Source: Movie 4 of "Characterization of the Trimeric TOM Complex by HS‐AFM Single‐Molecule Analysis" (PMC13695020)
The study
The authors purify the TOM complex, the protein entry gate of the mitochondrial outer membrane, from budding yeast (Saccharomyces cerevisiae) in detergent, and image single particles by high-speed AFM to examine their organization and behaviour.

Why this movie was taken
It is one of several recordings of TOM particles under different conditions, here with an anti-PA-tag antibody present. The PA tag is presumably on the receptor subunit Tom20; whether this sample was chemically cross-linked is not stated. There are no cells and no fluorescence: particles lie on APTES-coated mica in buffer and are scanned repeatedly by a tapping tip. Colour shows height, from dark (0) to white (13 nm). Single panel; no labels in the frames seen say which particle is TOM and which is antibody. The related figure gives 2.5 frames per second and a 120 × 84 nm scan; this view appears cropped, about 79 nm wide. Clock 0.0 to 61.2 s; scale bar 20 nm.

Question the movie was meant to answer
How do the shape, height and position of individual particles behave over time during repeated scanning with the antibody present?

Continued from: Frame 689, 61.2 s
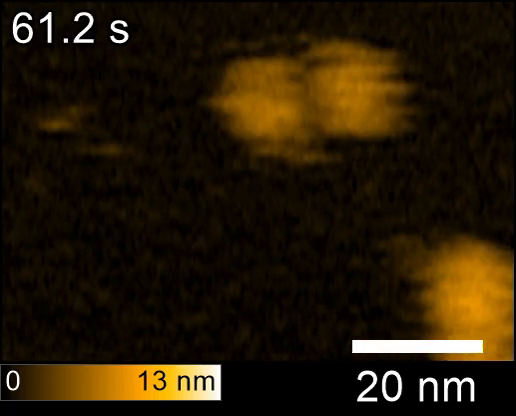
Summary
TOM admits precursor proteins to mitochondria: Tom20 and Tom70 catch them, and Tom40 pores pass them through the membrane. Here purified, detergent-covered particles rest on mica without import. Both particles end smaller. The complete one began near 38 by 20 nm and about 13 nm high. Between about 23 and 24.4 s its apparent volume fell and it turned by about 10°; afterwards it stayed about a fifth below its early volume. Its summit also rose, sank and split from scan to scan and within scans (for example 26.8–34.8 s). Mobile receptor domains, bound antibody or rocking could explain this, as could unstable tip tracking. Weak adsorption probably let both particles slide separately (19.6–23.6 s); shared jumps were probably scan-area shifts. Between 29.6 and 30.0 s the neighbour fell from about 13 to 7–8 nm and never recovered. Between 51.2 and 53.2 s the complete particle broke up: a separate body lay beside it at 52.4 s, fragments scattered at 52.8 s, and a two-lobed remnant about 5 nm high, a quarter of the volume, opened, closed and pivoted until 61.2 s. Small mobile objects came and went, touching the particle at 14.0–15.6 s, but none visibly attached for good.

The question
The movie answers it partly. Summit height is unstable from one 0.4 s scan to the next, while the footprint changes in steps: slightly at 23–24.4 s, drastically at 51.2–53.2 s. Positions creep by nanometres, clearly independently at 23.6 s, although scan-area shifts obscure longer paths. The antibody's effect is not answered: no frame shows stable binding or identifies antibody within a particle, and this recording has no antibody-free comparison of its own. Companion recordings whose titles mention no antibody also show bright, streaky height changes and particles coming apart, so neither needs antibody to explain it. Nor can tip force be separated from spontaneous motion. Cropping leaves the neighbour's full size uncertain.

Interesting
First, both particles lost height suddenly, the neighbour at 30 s and the complete one at about 52 s. At the same distance inside its edge the neighbour stood near 10–11 nm before 30 s and 6–7 nm after, so cropping is not the cause. Both may have shed a similar upper layer: a further TOM unit, antibody or both. Confidence is high for the drops, low for what left. Varying tip force and cross-linking would test it.

Second, the remnant's lobes, about 13 nm wide and 9–13 nm apart, pivot without parting (54.0–61.2 s). They resemble the units in the companion recording of a trimer splitting into a dimer and a monomer, so two TOM units are the leading reading. Confidence is moderate for two bodies, lower for identity, since each is as wide as a whole core dimer in cryo-EM (PMC7522991). Image purified core and antibody alone, and compare lobe volumes.

Third, a high strip, notch and projecting lip recurred (34.8–43.6 s), possibly a tethered receptor domain. Confidence is low, because tracking errors can look alike. Compare particles lacking Tom20 or Tom70, and rotate the scan direction.

